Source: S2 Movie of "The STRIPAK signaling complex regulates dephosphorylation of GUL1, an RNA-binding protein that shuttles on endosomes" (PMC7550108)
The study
The authors work with the filamentous fungus Sordaria macrospora and the STRIPAK phosphatase and kinase signalling complex. They compare protein phosphorylation in wild type and STRIPAK mutants, then study one protein, GUL1, a predicted RNA-binding protein, using deletion and phosphorylation-site mutants and live fluorescence imaging.

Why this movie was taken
It is part of the basic description of where GUL1 is in living hyphae. It shows a hypha of, most likely, the gul1 deletion strain carrying a GUL1-GFP fusion gene under a constitutive promoter. The printed caption says GUL1-DsRed, but the label in the frames says GUL1-GFP, as does the figure it belongs to; the label is followed here. No drug treatment is stated for this movie; a separate movie shows benomyl, a microtubule inhibitor. Single panel, greyscale, laser epifluorescence, 63x objective; brightness reports GUL1-GFP. 150 frames, 150 ms exposure, about 0.15 s apart; the clock is in seconds, from 0 to 22.354. Scale bar 10 µm.

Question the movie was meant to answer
How is GUL1 distributed in a living hypha, and how does its signal behave over time?

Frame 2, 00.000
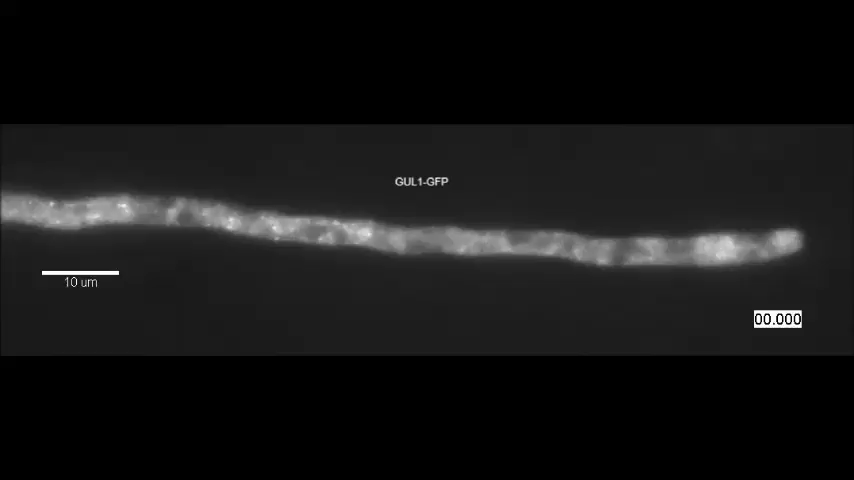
The hypha is a tube of cytoplasm about 4 µm wide that extends at its tip, and the roughly 100 µm behind the tip must keep supplying it with wall material, membrane and the mRNAs for making them. In other fungi, relatives of GUL1 (yeast Ssd1, Neurospora GUL-1) bind mRNAs, many encoding cell wall proteins, and are controlled by NDR-family kinases. Some fungi also carry mRNA along microtubules on moving endosomes. The movie asks whether GUL1 is simply dissolved in the cytoplasm or also gathers in particles, and whether those particles drift or travel.

At the start GUL1-GFP does both: a diffuse pool fills the hypha up to the apex, and small bright puncta sit within it, clearest in the older, subapical part. The puncta could be RNA-protein granules or GUL1 on endosomes; one frame cannot separate these. The pool is interrupted by darker rounded areas, probably vacuoles, nuclei or other organelles that exclude the protein. Cytoplasm about 10 µm behind the tip is especially rich in GUL1, with another bright zone at the apex, although thicker or less organelle-crowded cytoplasm would also look brighter. Because the promoter is constitutive, the amount of GUL1 may not be natural. Movement cannot be judged yet.

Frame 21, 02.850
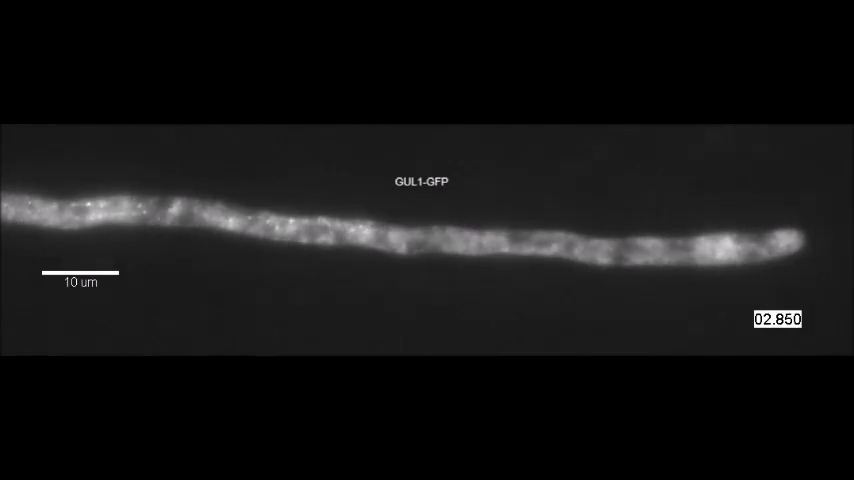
GUL1 puncta are behaving as two populations, one held in place and one running along the hypha in both directions, while the cytoplasm around them barely shifts. In the older part, one punctum keeps its place for the whole 2.85 s. Near it, a particle from the bright pair runs about 4 µm away from the tip in 1.2 s, at roughly 3 µm/s. A second, closer to the tip, does the same along the opposite wall at a similar speed. About 55 µm behind the tip another moves tipward, about 4 µm by 1.65 s, or 2.3 µm/s. Steady headings at these speeds fit motor-driven carriers such as endosomes, which move at about 2–3 µm/s in other fungi, and not diffusion.

The dark organelle regions stay put and traffic runs both ways, so bulk streaming does not explain this. A larger spot also forms where the first runner ends, brightens and spreads lengthwise, which could be puncta meeting and parting or a change of focus. The GUL1-rich zones near the tip persist without resolved particles, and the apex advances only about 0.1 µm.

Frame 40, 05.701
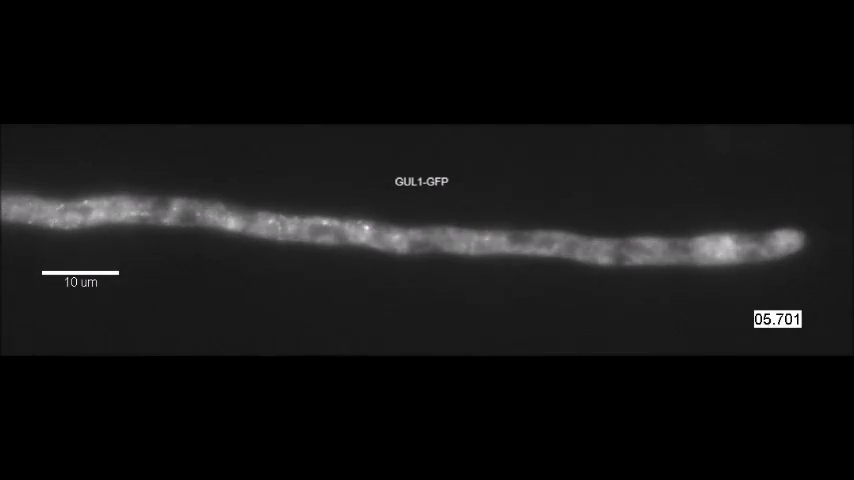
GUL1 particles are now running along shared lengthwise paths, in both directions, which strengthens the case for transport on tracks. In the older hypha, GUL1-GFP moves tipward along one axis through the middle of the tube, about 6 µm between 3.30 and 5.10 s, or about 3 µm/s on average. It slows near 4.35 s, where it looks like a bright streak almost 2 µm long, and then spreads into a row of puncta reaching further tipward by 5.25 s. Several carriers sharing the path, or an elongated endosome, would explain the streak. Along one wall meanwhile, a particle probably travels the other way past a dark organelle region, about 3.6 µm from 2.55 to 4.50 s, near 2 µm/s. Another, closer to the tip, also moves away from it at about 2.3 µm/s. Microtubules are the probable tracks, but they are unlabelled.

Other particles seem held: a punctum beside the wall keeps its place from about 4.35 to 5.25 s, then dims, by release or loss of focus. The dark organelle regions barely shift, again arguing against streaming. Near the tip, diffuse GUL1 dominates, although out-of-focus light could hide small particles.

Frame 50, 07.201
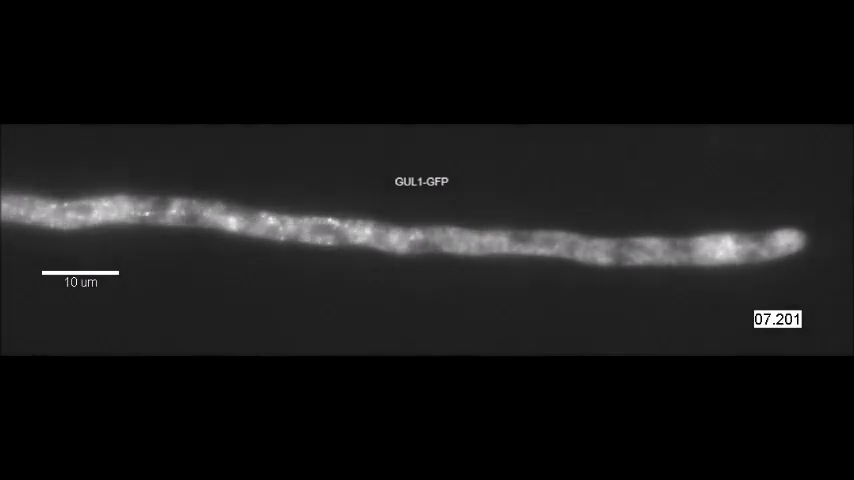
Two GUL1-GFP particles part in opposite directions in the oldest part of the hypha, a clear sign of active transport both ways. Near one wall, a punctum advances tipward by about 2 µm between 6.45 and 7.20 s, with similar steps each time. That is roughly 2.7 µm/s, within the range of motor-driven endosomes in other fungi. From almost the same place, a fainter particle leaves away from the tip at about 2.4 µm/s. Diffusion would be unlikely to keep such steady headings, and flow could not carry neighbours opposite ways. Kinesin and dynein on microtubules are plausible drivers, but none is labelled.

Just ahead of the tipward runner, another punctum barely moves from 6.00 to about 6.90 s, then starts to shift tipward by 7.20 s. One at the opposite wall holds until about 6.90 s and then dims. GUL1 beside a dark organelle region brightens by 6.00 s and stays there. These particles may be tethered or off tracks. The apex and the GUL1-rich zone behind it keep their appearance.

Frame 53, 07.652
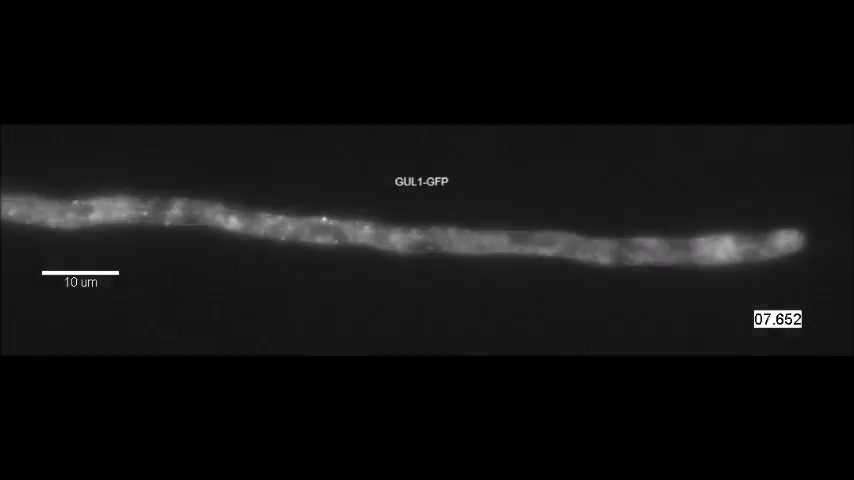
GUL1 transport toward the tip continues, with two carriers following the same route. In the oldest part of the hypha, two puncta lie about 1.6 µm apart beside one wall. The leading one is the particle that had been held just ahead of the earlier run. It has now set off and moves tipward in every frame, about 1.2 µm in 0.45 s, or 2.7 µm/s. The follower is the earlier runner itself, still moving at about 2.5 µm/s, then fading by 7.50 s, perhaps by leaving focus. A docked particle that starts at full speed suits capture by a motor or release from a tether. Shared direction along one wall supports a common track, probably a microtubule, and the dark organelle region just ahead stays put, so streaming is not carrying them.

Other GUL1 particles hold their position: the bright punctum tipward of that organelle shifts by only a few tenths of a micrometre, and one along the same wall further toward the tip stays in place. The final dimming also affects the background, so it does not show puncta dissolving. The apical GUL1 zones are unchanged.

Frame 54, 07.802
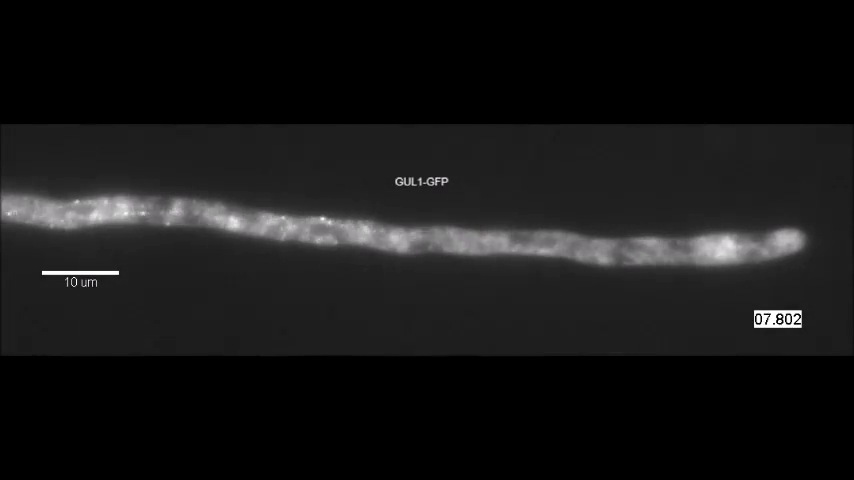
GUL1 particles mostly hold position over this single 0.15 s step, and the carrier beside the wall may be slowing. The punctum next to the dark organelle region, probably the leading carrier of the last note, advances at most about 0.2 µm tipward, half its earlier step. That could be a pause on its track, but it is close to the precision of reading a position. A punctum at the opposite wall and the GUL1-rich cytoplasm beside the organelle stay put, so the cytoplasm is still not streaming.

Puncta along the hypha, including one further tipward along the first wall, stand out more clearly now. The diffuse pool and background brighten together, as in recovery from the last frame's dimming, so this does not show new granules assembling. It supports the view that the puncta had not dissolved. The GUL1-rich zones at and behind the apex persist, and the tip does not measurably extend.

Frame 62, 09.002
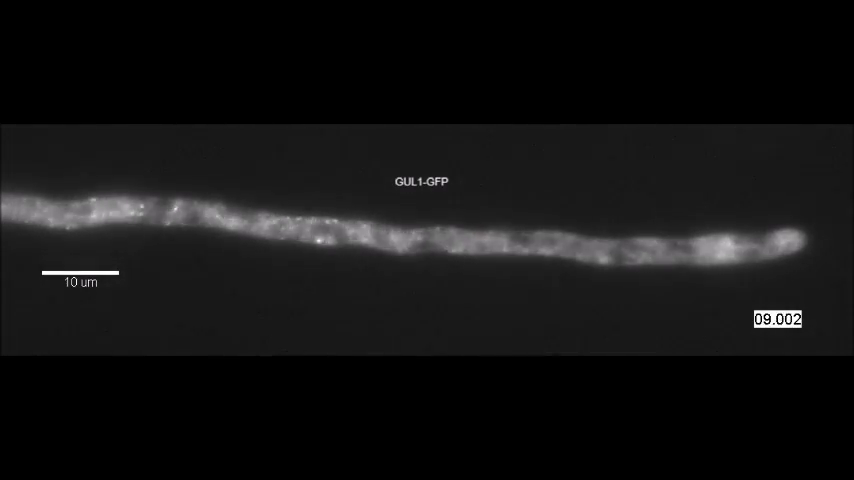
The carrier beside the wall only paused, then resumed its run toward the tip, which is stop-and-go behaviour typical of motor-driven cargo. The GUL1-GFP punctum hardly moves from 7.80 to 8.10 s, then advances in each later view, about 2 µm by 9.00 s. That is roughly 2.3 µm/s, close to its earlier 2.7 µm/s. It passes along the dark organelle region, which stays in place, as do puncta at the opposite wall, so the particle moves independently of the cytoplasm. A microtubule running between organelle and wall is a likely track, and brief motor detachment or crowding could explain the pause, though neither is visible.

Farther tipward, a GUL1 punctum at the opposite wall moves the other way, about 2 µm away from the tip between 7.95 and 9.00 s, in small successive steps. At 9.00 s it is bright beside a second, held punctum. Opposite headings at the same moment mean two-way traffic in one hypha, as expected if kinesin and dynein both act on the carriers. The apical zones remain diffuse and unchanged.

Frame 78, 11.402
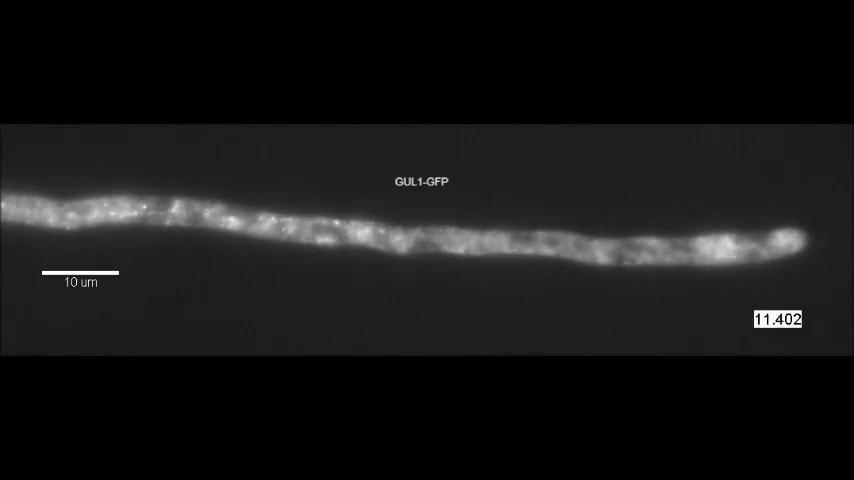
GUL1 carriers keep running along both walls while other GUL1 gathers and disperses at a fixed site beside the dark organelle region in the oldest part of the hypha. The carrier that passed the organelle continues tipward along the same wall, about 4 µm more by 10.65 s at roughly 2.4 µm/s, so its run covers about 8 µm in all. Beside the organelle, GUL1-GFP brightens by 9.45 s, narrows to a compact spot by 10.20 s, is bright again at 10.95 s and is diffuse by 11.40 s. The dimming at 10.65 s affects the whole hypha, so it is not release. Carriers may be stopping or crowding where the organelle narrows the cytoplasm, though particles entering and leaving focus could look similar. The organelle itself stays put.

Farther tipward, one of the wall-side puncta stays docked, while another leaves it after about 10.35 s at some 2 µm/s toward the tip. Along the opposite wall, one particle runs away from the tip at about 2 µm/s until 10.80 s, and another advances tipward over several micrometres at about 2.6 µm/s. The apical zones remain diffuse.

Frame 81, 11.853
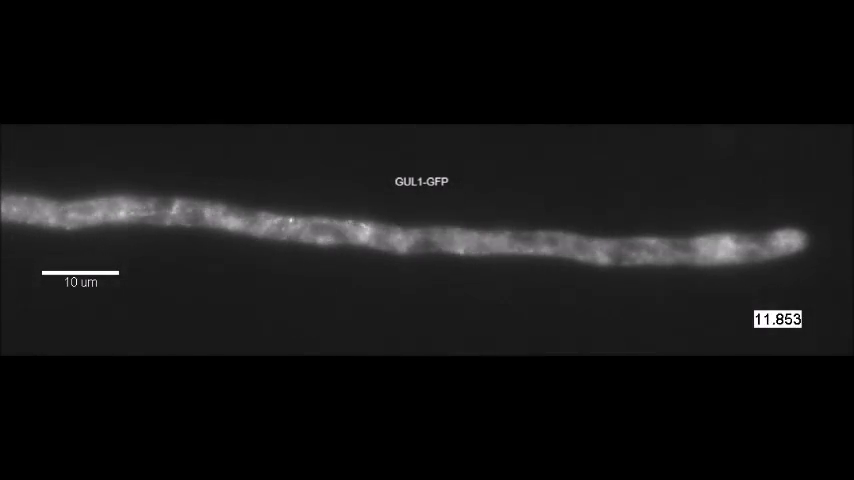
GUL1 stays concentrated along a lengthwise path in the oldest part of the hypha, while individual particles along it appear and fade within a few tenths of a second. The row seen at 11.40 s becomes an elongated streak by 11.55 s and, by 11.85 s, contains a compact spot, with a thin line of GUL1-GFP continuing tipward past a dark region. This persistence suits a track carrying successive particles, probably a microtubule or bundle. The spot could be the 11.40 s punctum moved about 1.2 µm tipward, at roughly 2.6 µm/s, but its path is lost within the streak.

Nearby GUL1 at the wall and beside a dark organelle region stays fixed, so cytoplasmic flow is not moving the row. Farther tipward, the carrier that had been advancing along one wall moves another 1.4 µm toward the tip and is sharpest at 11.85 s despite dimming of the whole field, ending a run of about 10 µm at roughly 2.6 µm/s. That same dimming means weaker puncta elsewhere need not have dispersed. The apical zones are unchanged.

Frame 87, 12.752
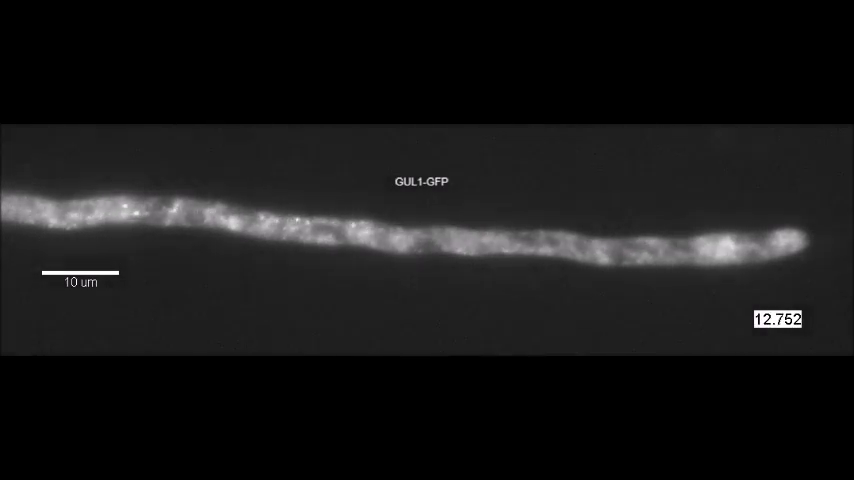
GUL1 along the lengthwise path collects into a compact particle that then nearly stops, so a track that carried fast traffic now holds slow cargo. In the oldest part of the hypha, the GUL1-GFP line extends tipward from 12.00 to 12.30 s and condenses into one bright punctum by 12.45 s. That punctum then advances only about 0.3 µm in 0.3 s, well below the 2–2.7 µm/s of earlier runs. Several carriers may have bunched at an obstacle, or one may have slowed into focus; fusion cannot be shown.

A second punctum, about 1 µm to the side, comes in from the tipward side by 12.15 s and then keeps nearly the same place, perhaps docked. GUL1 beside the dark organelle region persists before becoming more diffuse at 12.75 s, and the organelle stays put.

Farther tipward, the wall-side carrier that had just arrived probably turns round: from about 12.15 s a particle leaves that spot away from the tip, about 1.9 µm by 12.75 s. Behind it along the same wall, another advances tipward at about 2.5 µm/s. A turn suits cargo carrying opposing motors, though one particle replacing another is possible. The apical zones are unchanged.

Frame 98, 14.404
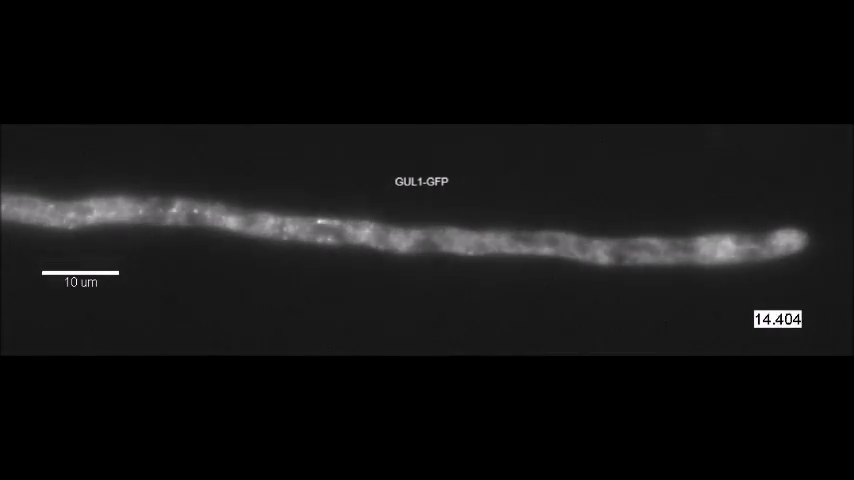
GUL1 traffic runs both ways along the hypha, and in the oldest part several particles now head away from the tip. The compact GUL1-GFP punctum that had nearly stopped by 12.75 s stays until about 13.20 s, then moves away from the tip, about 1.3 µm by 13.65 s, along almost the same line. That is roughly 2.8 µm/s, close to the tipward runs; it then slows and fades. Its neighbour, docked about 1 µm to the side, leaves the same way at about 2.6 µm/s. A motor switch could explain the first reversal, for example kinesin giving way to dynein on a microtubule. Closer to the tip, another particle starts a steady tipward run at 13.50 s, so the headings are not set by flow.

Beside the dark organelle region, diffuse GUL1 resolves into two puncta by 13.35 s. One keeps its place to about 14.10 s while dimming, so this site again holds particles, and the organelle stays put.

Farther tipward, a carrier runs tipward into a wall-side row and slows there after 13.20 s, and probably another arrives from the tipward side. A streak about 2 µm long is bright there at 14.40 s despite general dimming, so carriers are probably bunching on a track. The apical zones are unchanged.

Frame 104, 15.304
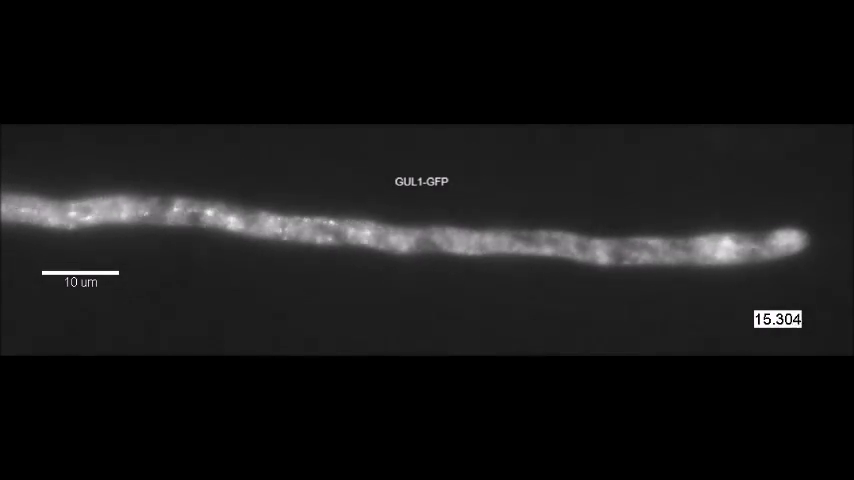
GUL1 is held around the dark organelle region in the oldest part of the hypha while carriers keep running elsewhere. On the organelle's side away from the tip, a GUL1-GFP punctum becomes more compact after 14.40 s but shifts no more than a few tenths of a micrometre to 15.30 s. Along the organelle's other margin, GUL1 gathers from about 14.85 s into a short, nearly stationary row, as a particle coming from the tipward side at about 3 µm/s reaches this margin. So the site probably fills by arriving traffic; the organelle is unlabelled, so tethering to its surface cannot be shown.

Farther tipward, the wall-side streak shortens to one punctum that stays put, while a particle leaves it away from the tip at about 2.5 µm/s after 14.70 s. Between these sites, a bright punctum advances about 1.8 µm tipward, continuing the run begun at 13.50 s, with another particle behind moving the opposite way. A faint one tipward of the row also runs tipward, at about 3 µm/s. The two-way movement suits motors on microtubules.

The whole hypha brightens at 15.30 s, so the stronger apical signal does not show GUL1 arriving there.

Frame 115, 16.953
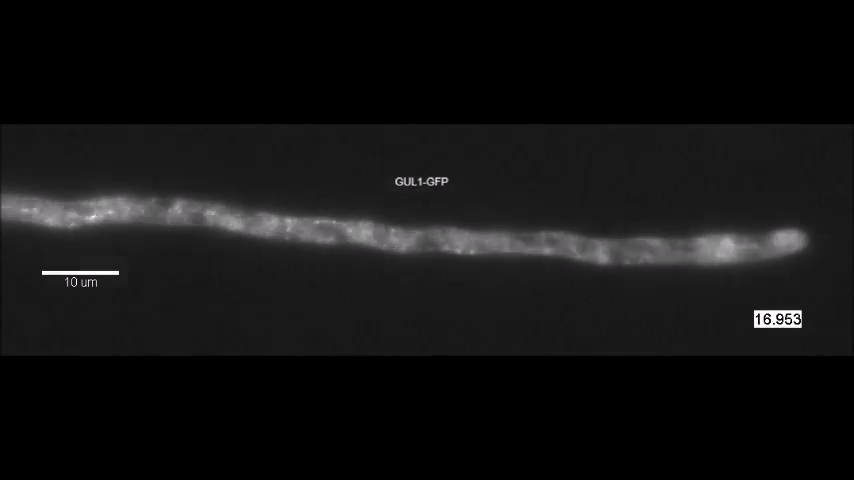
GUL1 leaves its holding sites around the dark organelle region in the oldest part of the hypha, then gathers along one of them again within about a second, so the particles are held only briefly. The compact GUL1-GFP punctum on the side away from the tip is lost by 15.60 s. The row along the other margin fades by 16.05 s, then returns at 16.65 s as an elongated cluster that is still bright at 16.95 s despite general dimming. A particle that had run to the organelle by 16.05 s probably turns there and moves back tipward along the margin, about 2 µm, feeding this cluster. The organelle stays put.

Traffic converges on this region. On its tipward side, a bright punctum moves about 1 µm away from the tip between 15.60 and 15.90 s, roughly 3 µm/s, and keeps that heading, dimmer, to the end of the interval. On the other side, a punctum advances tipward from 16.20 s, about 2.7 µm by 16.95 s, at more than 3 µm/s. Farther tipward, the long tipward run also continues at about 2.7 µm/s. This strengthens the case for two-way, motor-driven transport, probably on microtubules. The apical zones remain diffuse.

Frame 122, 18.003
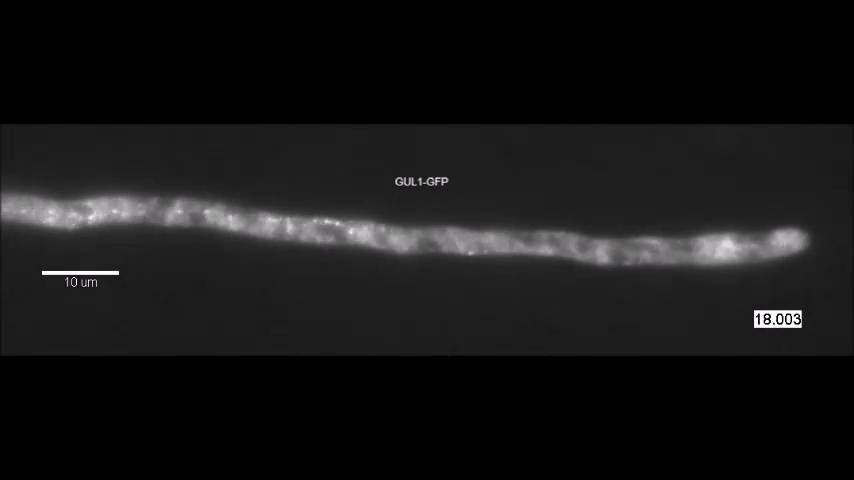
Two GUL1 carriers pass each other head-on in the oldest part of the hypha, the clearest sign of two-way transport. At about 17.10 s one GUL1-GFP particle heading tipward and one heading away from the tip meet on almost the same line. Both continue, at more than 3 µm/s. The tipward one slows near 17.70 s behind the dark organelle region, where a compact punctum at 18.00 s is probably the same particle. Neither flow nor diffusion gives such crossing, so motors on parallel tracks, or on one bundle, are likely.

At the organelle's tipward margin, the elongated cluster persists until about 17.55 s, then weakens, while a carrier arriving from the tipward side passes into it. The cluster becomes more diffuse at 18.00 s although the hypha is brighter, so particles are leaving the site or the focal plane.

The wall-side row farther tipward lasts the whole second, and behind it the long tipward run continues at about 2.7 µm/s. At the opposite wall, about 43 µm behind the apex, a punctum held until 17.55 s sets off tipward, 1.5 µm by 18.00 s. The GUL1-rich zone near the apex rises and falls with the rest of the hypha, so there is no evidence of GUL1 delivery there.

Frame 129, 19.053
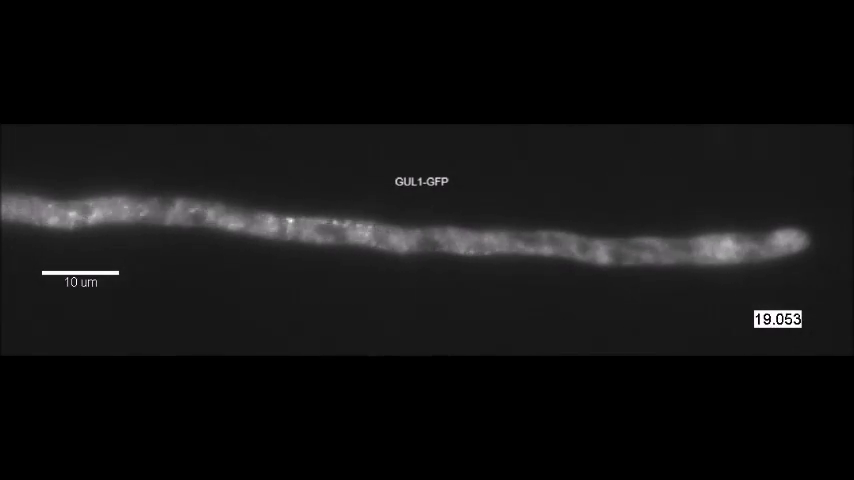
GUL1 carriers now arrive at the holding sites, and the main one, in the oldest part of the hypha, fills again. A particle that had been running away from the tip reaches the dark organelle region's tipward margin by about 18.45 s. It then seems to travel along the organelle to the far side by 18.90 s. There GUL1-GFP condenses into a short, bright cluster by 18.75 s, which stays in place and only looks weaker at 19.05 s as the whole hypha dims. This suggests a site filled by docking carriers, although refocusing could contribute. A punctum near the wall holds position from 18.30 s, and tipward of the organelle another particle runs tipward at about 3 µm/s.

Farther tipward, the punctum that brightens at the rear of the wall-side row at 19.05 s has arrived there: it is the long tipward run, which since 13.50 s has covered about 15 µm at some 2.7 µm/s. At the opposite wall, the compact punctum separates into one that stays and one that moves about 2 µm tipward, slowing by 19.05 s. So carriers join and leave docked particles. The apical zones remain diffuse.

